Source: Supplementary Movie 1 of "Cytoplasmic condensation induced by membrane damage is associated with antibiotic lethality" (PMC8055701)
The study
The authors treat growing Escherichia coli with antibiotics of three classes (aminoglycosides, fluoroquinolones and β-lactams) and follow individual cells by microscopy, alongside bulk-culture survival tests, to learn what happens to cells after the drug has hit its primary target. Kanamycin is an aminoglycoside; its primary target is the 30S ribosomal subunit.

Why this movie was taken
It is part of the basic long-term description of treated cells. Wild-type E. coli MG1655 in log phase were loaded into a microfluidic chip and kept in LB medium with kanamycin at 10x the minimum inhibitory concentration (working MIC 5 µg/mL). Single panel, phase contrast, no fluorescent marker; grey levels reflect optical density, so dense material looks dark. The printed clock (hours:minutes:seconds after treatment) runs from 00:00:00 to 11:20:00 over 341 frames, which works out at about 2 min per frame if evenly spaced. Scale bar 10 µm.

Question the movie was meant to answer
How, if at all, do the shape, size and internal appearance of individual cells change over time under kanamycin, when, and how much do cells differ from one another?

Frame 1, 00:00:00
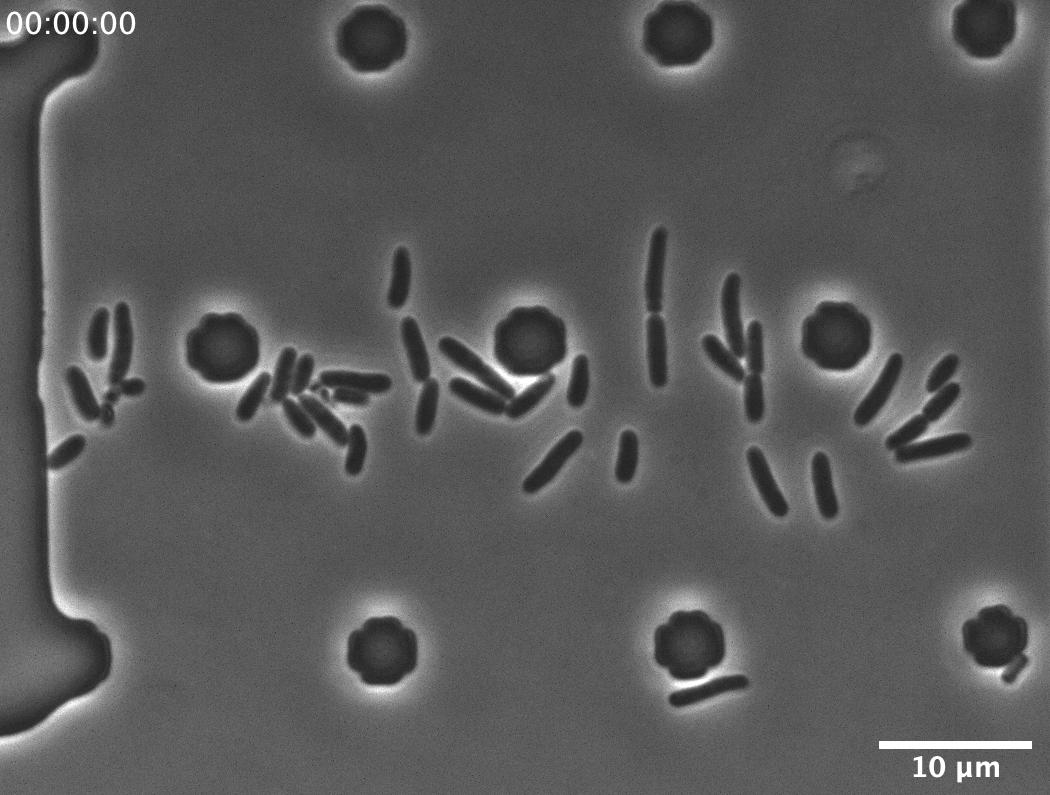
These are log-phase *E. coli*, each a rod held in shape by a peptidoglycan wall under turgor and packed with ribosomes, protein and a nucleoid. In rich LB such cells normally elongate by inserting new wall along their sides, then divide at midcell. Protein synthesis sets the pace, and respiration maintains the membrane potential.

Kanamycin, here at 10x MIC (about 50 µg/mL), attacks that engine. In other work it binds the decoding centre of the 30S subunit, causing misreading and impaired translocation [PMC7987974]. Its uptake is usually tied to the proton motive force, although one study found that the drug enters without membrane voltage and needs voltage to kill rather than only stall cells [PMC7406350]. The movie asks what happens to the cell body after that hit, and whether all cells follow the same course.

At time zero the population still looks like a growing culture. Most cells are smooth rods roughly 3–6 µm long, a spread expected from an unsynchronised cell cycle, and several lie end to end as pairs that have probably just divided or are finishing septation. Their interiors are almost uniformly dark, so the cytoplasm is dense and apparently intact, with no obvious shrinkage. The exceptions are a paler cell beside a chamber pillar, possibly already damaged, and small rounded bodies within two clusters, perhaps minicells or debris. These predate any visible drug effect.

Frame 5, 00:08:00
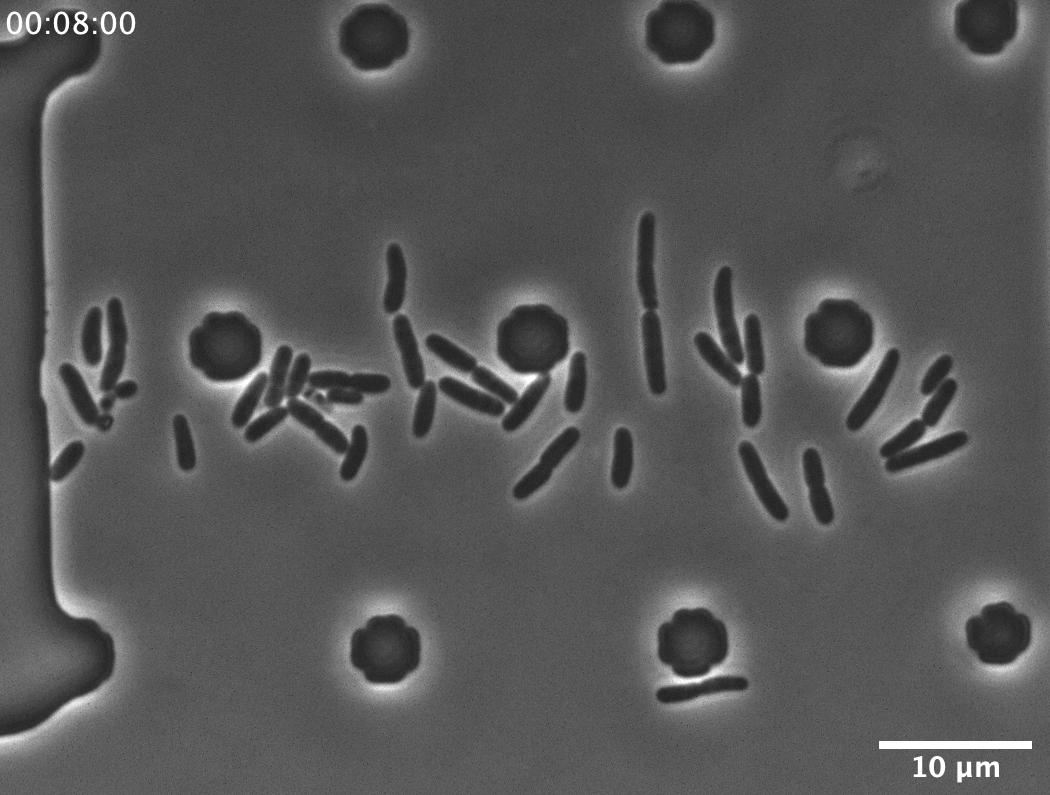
The cells are still growing and dividing, so the drug has not yet stopped the growth machinery. The two cells of the joined pair in open medium each lengthened by roughly 15–23% in 8 minutes, and several isolated rods gained 14–20% with no change in width. The gain was as large in the second 4 minutes as in the first, so no slowing shows yet. Wall insertion and turgor therefore remain coordinated. Septation is advancing too: the long cell beside the central pillar has pinched into two, and midcell waists have appeared or deepened in several others, while short rods merely elongate, consistent with their different cell-cycle stages.

That growth corresponds to a doubling time of about 27–42 minutes, somewhat slower than the roughly 20 minutes typical of LB at 37 °C. Early translational inhibition could explain this, but so could temperature or loading stress. Kanamycin may still be accumulating, while existing divisome and wall enzymes complete divisions already under way. Interiors stay dense, with no visible lysis. The pale cell vanished and a new rod appeared, probably carried by flow, so neither indicates death or birth.

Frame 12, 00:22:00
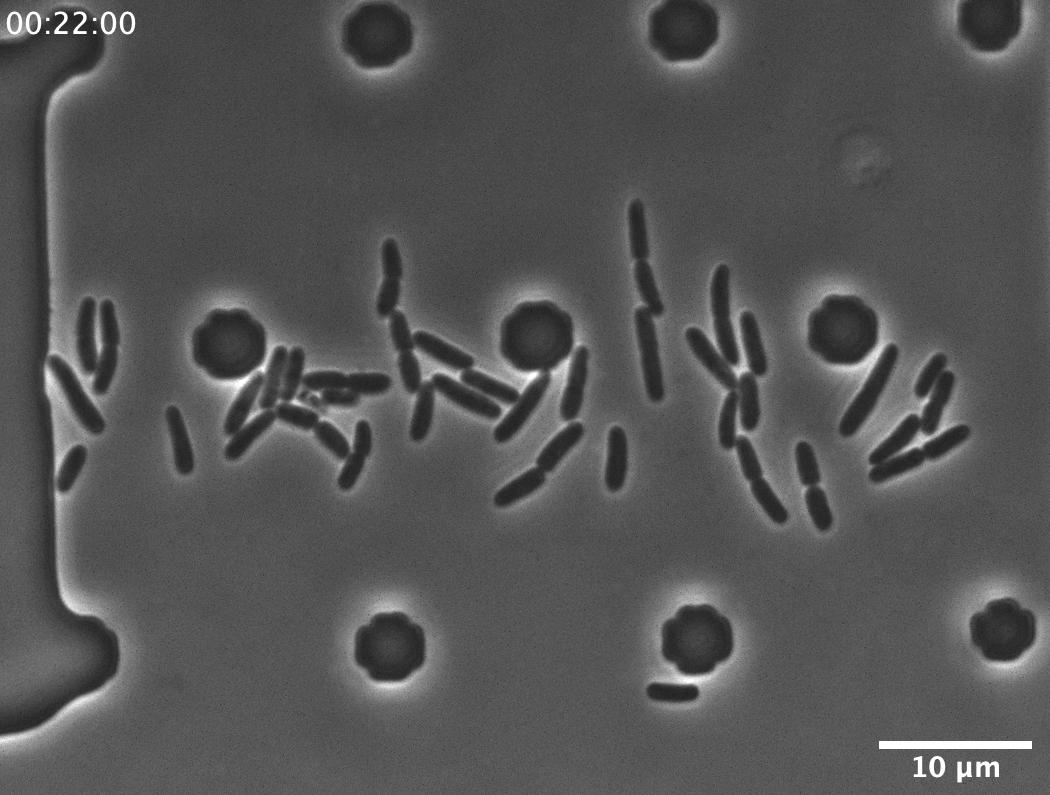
The cells keep dividing while their elongation comes almost to a halt, so more of them are ending up as short daughters. The upper cell of the open-medium pair, the curved rod below the neighbouring group and cells in the chain beside the central pillar all pinched at midcell, mostly by 16 minutes. Several established rods gained only about 2–11% in 14 minutes, and nearly all of that before 16 minutes; they had gained 14–23% in the previous 8. The rod that arrived near the left wall still lengthened by about 20%, though part of that may be the cell settling flat.

Such a fast brake fits kanamycin cutting the protein supply for growth, while divisome proteins already assembled complete committed septa. Adjustment to the chip remains an alternative cause. Wall synthesis and turgor still hold up: the rods keep their width and dense cytoplasm, and none visibly lyses.

The pair beneath the lower pillar has lost one member, and a new rod has appeared below the neighbouring group. Both probably reflect detachment and flow, as does the loss of the small bodies by the chamber wall.

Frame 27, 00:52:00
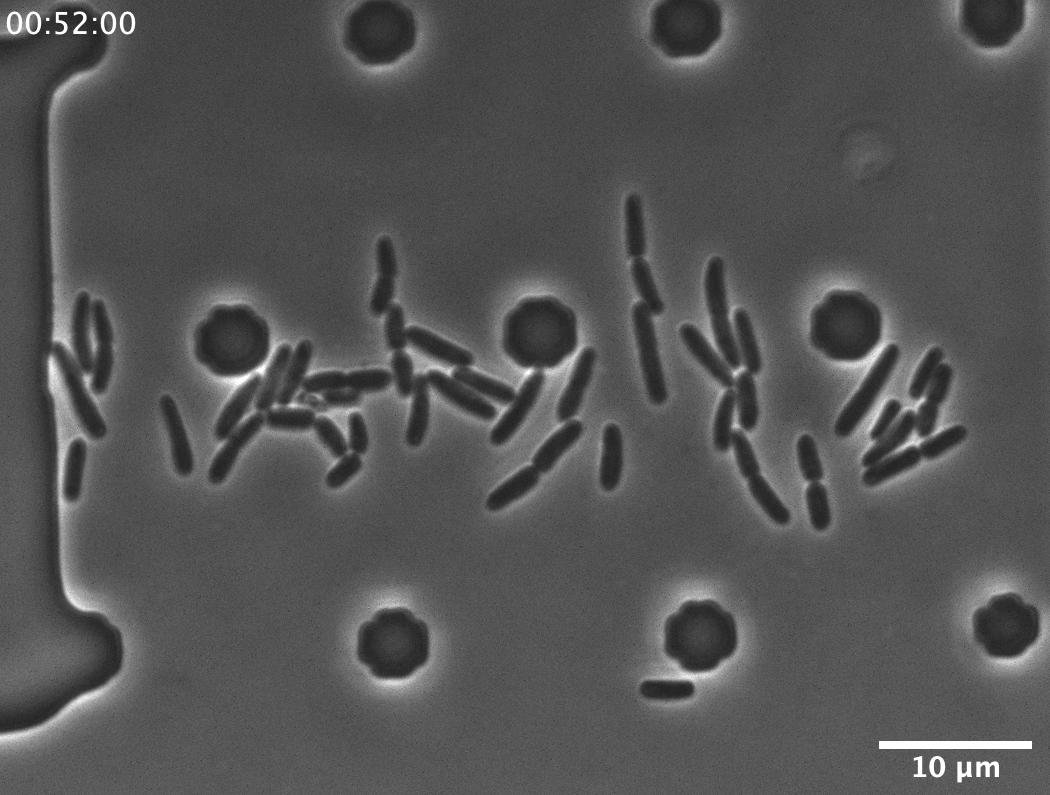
Growth has now stalled across most of the population, though not equally in every cell. Over these 30 minutes the rod alone in open medium, the long rod by the right-hand pillar and the uppermost rod near the central chain changed by no more than about 3%, having already slowed sharply before 22 minutes. The isolated rod and the short wall-side cell at the left still gained nearer 15–20%, the isolated rod all of it before 38 minutes. Such a lasting stop fits kanamycin-blocked translation and weakens the case for brief chip stress. The spread probably reflects differences in drug uptake or remaining protein synthesis.

Division is fading too. The bent pair below the left cluster hinged apart by 36 minutes, and a cell in that cluster appears to be developing a waist, but few new septa form, suggesting mostly committed divisions are finishing.

Widths and dense interiors persist without lysis, so envelope and turgor outlast growth. The short rod beside the right cluster drifted in around 48 minutes; it is not a daughter.

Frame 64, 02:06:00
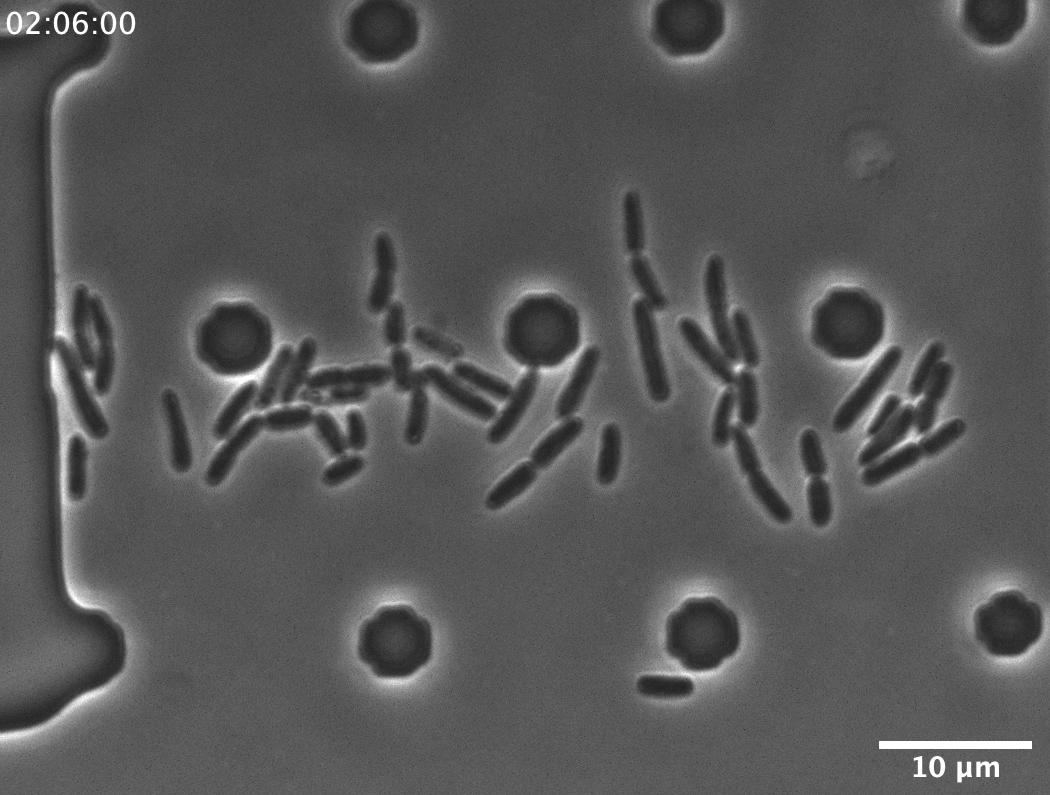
Growth has essentially stopped, and one cell is now losing its contents while its neighbours stay dense. The isolated rod near the left wall and the long rod in open medium hold nearly constant lengths over 74 minutes, and I see no clear new separations, as expected if blocked translation has exhausted the supply for growth and septation.

The rod between the central chain and pillar is the exception. By 01:16 it had shortened and a faint smudge lay beside it; it then paled progressively to a granular, low-density rod, ending near 3.6 µm, from about 5 µm. Shrinkage with a retained rod outline suggests lost turgor and leakage of cytoplasm through a damaged membrane, leaving the peptidoglycan sacculus standing, rather than explosive wall failure. The smudge may be escaped material. In other work, mistranslated proteins in the envelope can make it leaky, but this movie cannot show that cause.

A few other rods look slightly mottled, and one has a small bright polar spot, perhaps early internal reorganisation. Similar neighbours thus fail at different times.

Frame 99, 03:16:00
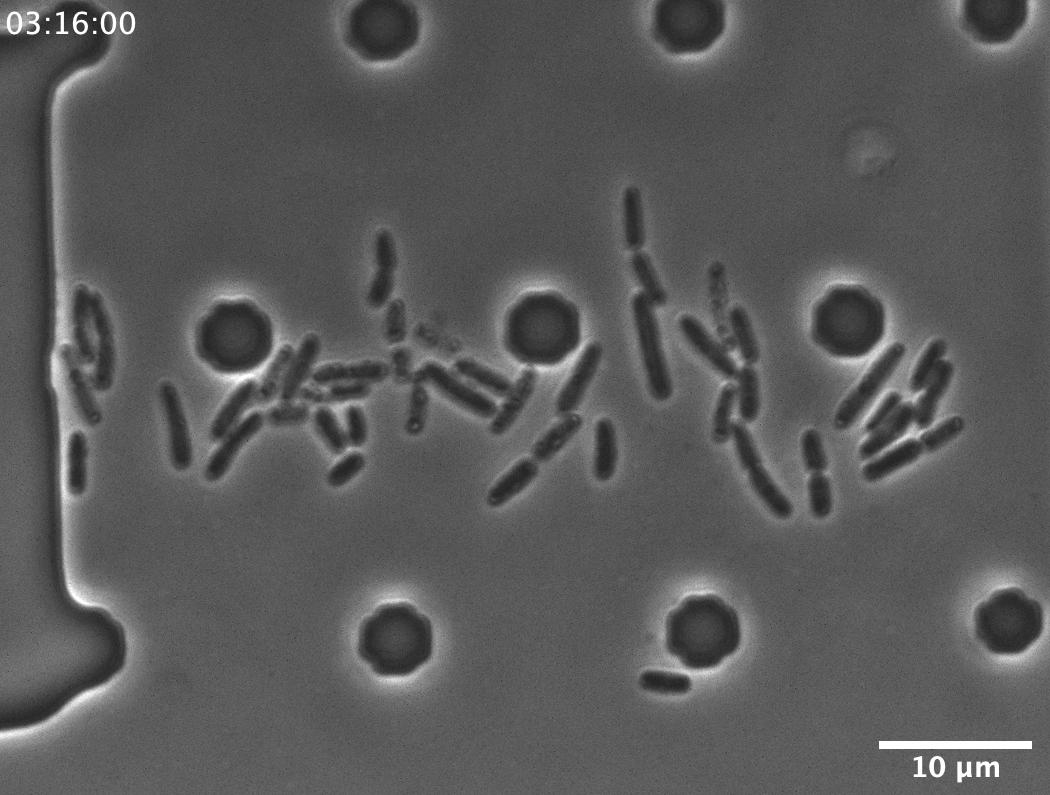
Cell failure is spreading through the non-growing population, and in each case it takes tens of minutes rather than one sudden step. The upper long rod of the right-hand chain was dense at 02:18; granules appeared at its inner end by about 02:24 and spread along it, and it was pale by about 03:00, having shortened from roughly 6.6 to 5.4 µm. The rod beneath the central pillar became mottled more gradually from about 02:40, and the long wall-side rod at the left paled and shrank between about 02:30 and 03:10. The cell lost earlier has faded to scattered granules, while its sister, which divided from it in the first 8 minutes, is still mostly dense.

Shortening without bulging or bursting suggests a slackening wall around a protoplast that has lost turgor, water and solutes through a damaged membrane. Dense lumps beside light pockets suggest that the remaining cytoplasm collapses unevenly while some material escapes. This refines the earlier picture of simple leakage. Small bright spots might instead be refractile aggregates of mistranslated protein, which phase contrast cannot distinguish from voids.

Several rods, including the long one in open medium, remain dense, so stalled growth alone does not set the time of failure.

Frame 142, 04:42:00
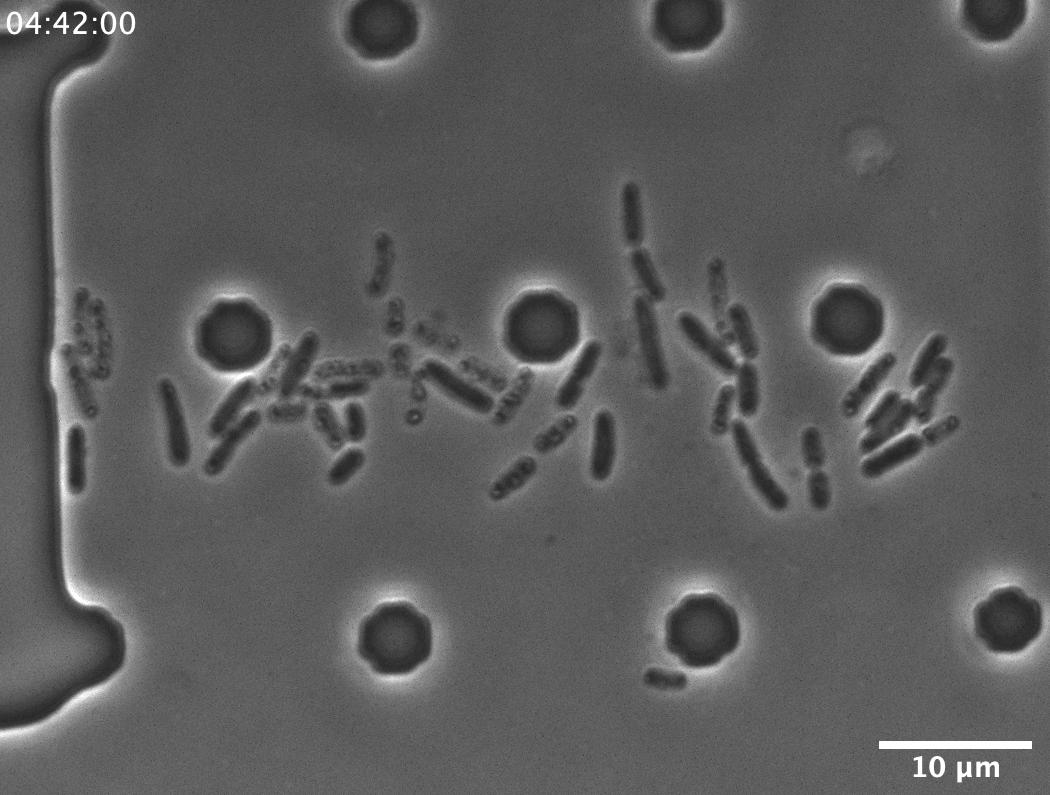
Loss of cytoplasm is now spreading through much of the population, and neighbouring cells reach it by different routes. The long rod in open medium released a faint smudge at about 03:54, while its interior was still dense; only then did it shorten, from about 7.1 to 6.2 µm, and pale rather evenly. Material therefore escaped at the onset, as in the first failure. Because the smudge stays put, it is probably large or sticky, such as aggregated protein or DNA, rather than only small solutes.

The long rod by the right-hand pillar shortened more and was granular by about 04:00. In the wall-side pair, one cell broke into lumps by 03:44 and its neighbour only between 04:14 and 04:42. None of these cells bulges or bursts.

Some dense cells do the opposite. The short rod below the central pillar and the short wall-side rod each lengthened by around 10%, so residual synthesis or slow swelling may persist there.

The rod beside the central pillar darkened, shortened slightly and by 04:42 had a light notch at midcell, within a few minutes. Its protoplast is probably drawing back from the wall, as in plasmolysis, where the inner membrane separates from the wall [PMC3325977]. Nearby cells did not change with it, so focus is not the cause.

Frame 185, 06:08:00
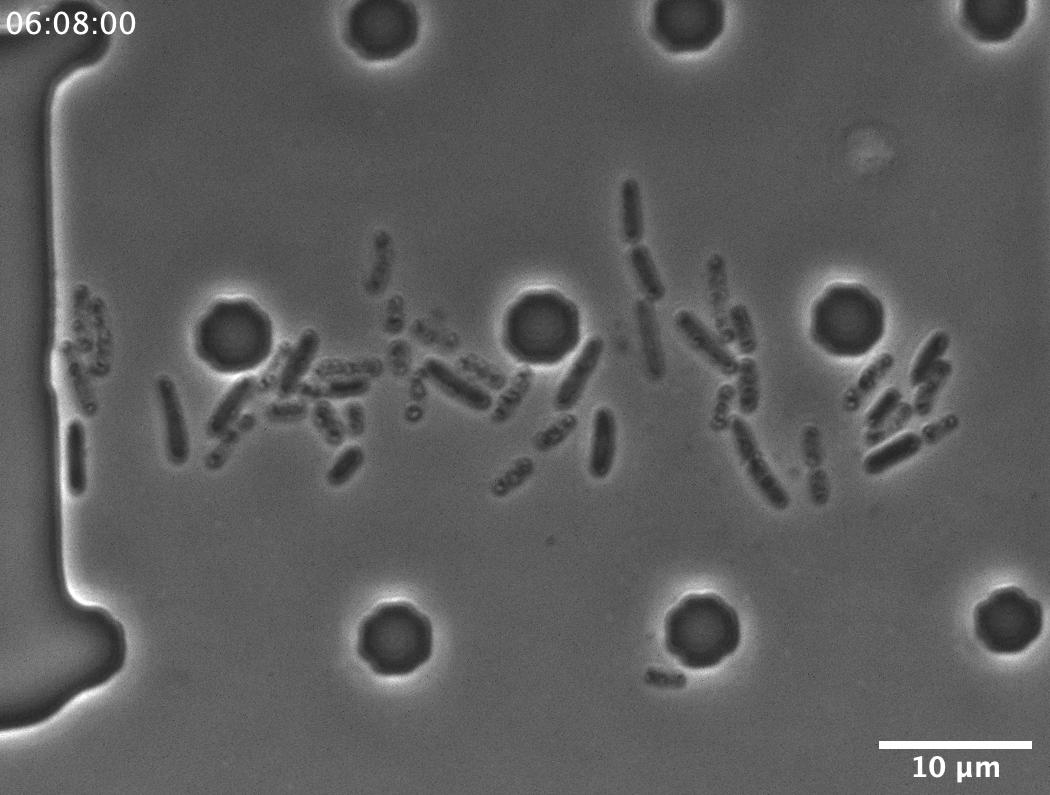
Loss of cytoplasm keeps recruiting cells one at a time, but one cell shows that an early step can be undone. The rod beside the central pillar drew into two dense halves around a light gap until about 04:58, filled its outline again by 05:06, notched once more at 05:12 and was even and longer by 05:30. Reversal within minutes suggests a protoplast that shrinks and re-expands, so its membrane probably still holds an osmotic gradient; rolling of the rod is a weaker alternative.

Elsewhere the losses persist. The lower-left rod near the left pillar broke into lumps between about 05:00 and 05:30 and shortened from roughly 5.2 to 4.4 µm. A rod inside the right cluster and the pair beside the curved rod also collapsed. The pale rod in open medium shortened steadily from about 6.2 to 5.4 µm and nearly stopped by about 05:30.

The long curved rod at the bottom of the right-hand chain shows a different step: lighter bands crossed its dense interior by 05:54, with no clear shortening. Its cytoplasm is probably separating into dense and dilute zones, though aggregates or a rearranged nucleoid could look similar.

Emptied cells keep their rod outlines, so their walls persist. The short wall-side rod stays dense and lengthened by a further 8%; density alone does not show viability.

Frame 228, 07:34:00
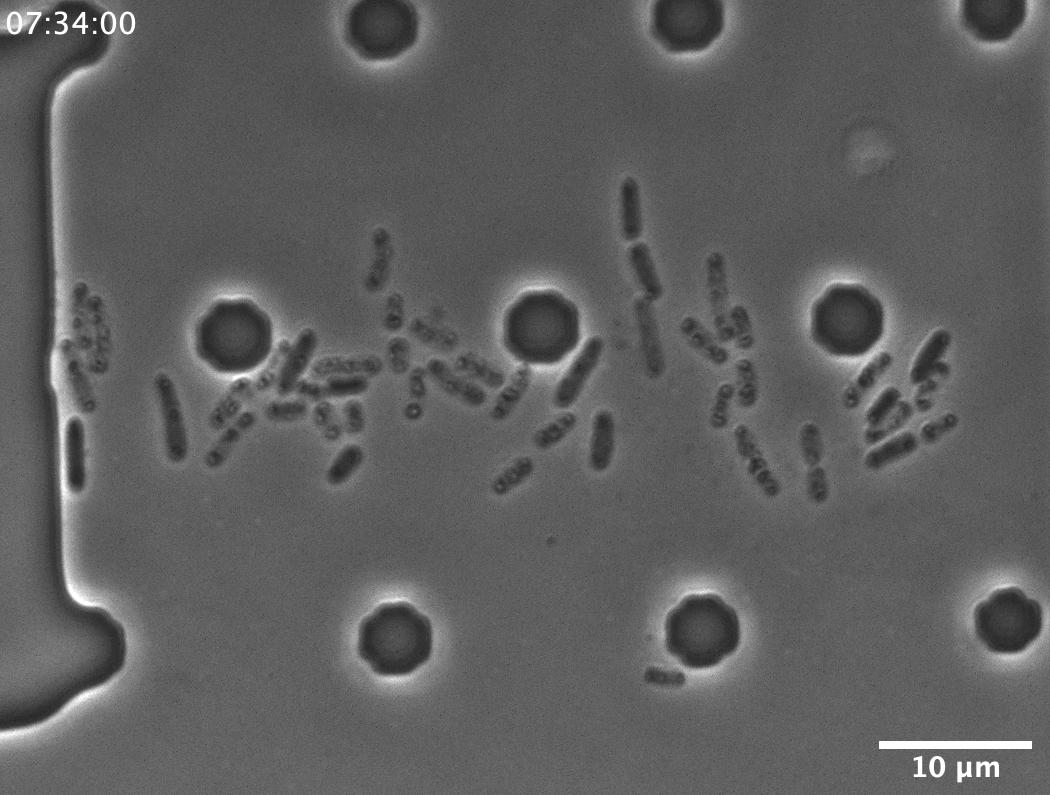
More cells are crossing from stalled to collapsed, and the banded rod at the bottom of the right-hand chain now shows how the steps are linked. It shortened from about 6.8 to 5.2 µm, mostly by 07:06, while its light bands became rounded pockets between dense lumps. Internal separation therefore came before most of the shrinkage, at least here, as if a damaged membrane first let the cytoplasm condense unevenly and then let turgor fall. Its upper chain neighbour, dense at 06:22, was granular by 06:52 and ended near 4.1 µm, down from 5.6. The long rod to the left of the central pillar paled over the same period, and the spindle-shaped rod in the left cluster broke into rounded lumps by the end.

The short rod below the central pillar took the reverse order. It shortened by about 10% by 06:38 while still dense; a light zone then appeared at its middle, and by 07:34 it had lost about a third of its contrast and was near 3.9 µm, from 4.6. Any residual growth has ended there, and loss of water probably came before loss of macromolecules.

The long-emptied rod in open medium barely shortened further, so its wall has probably relaxed fully. The wall-side rod and the open-medium pair above it remain dense, and the wall-side rod has stopped lengthening.

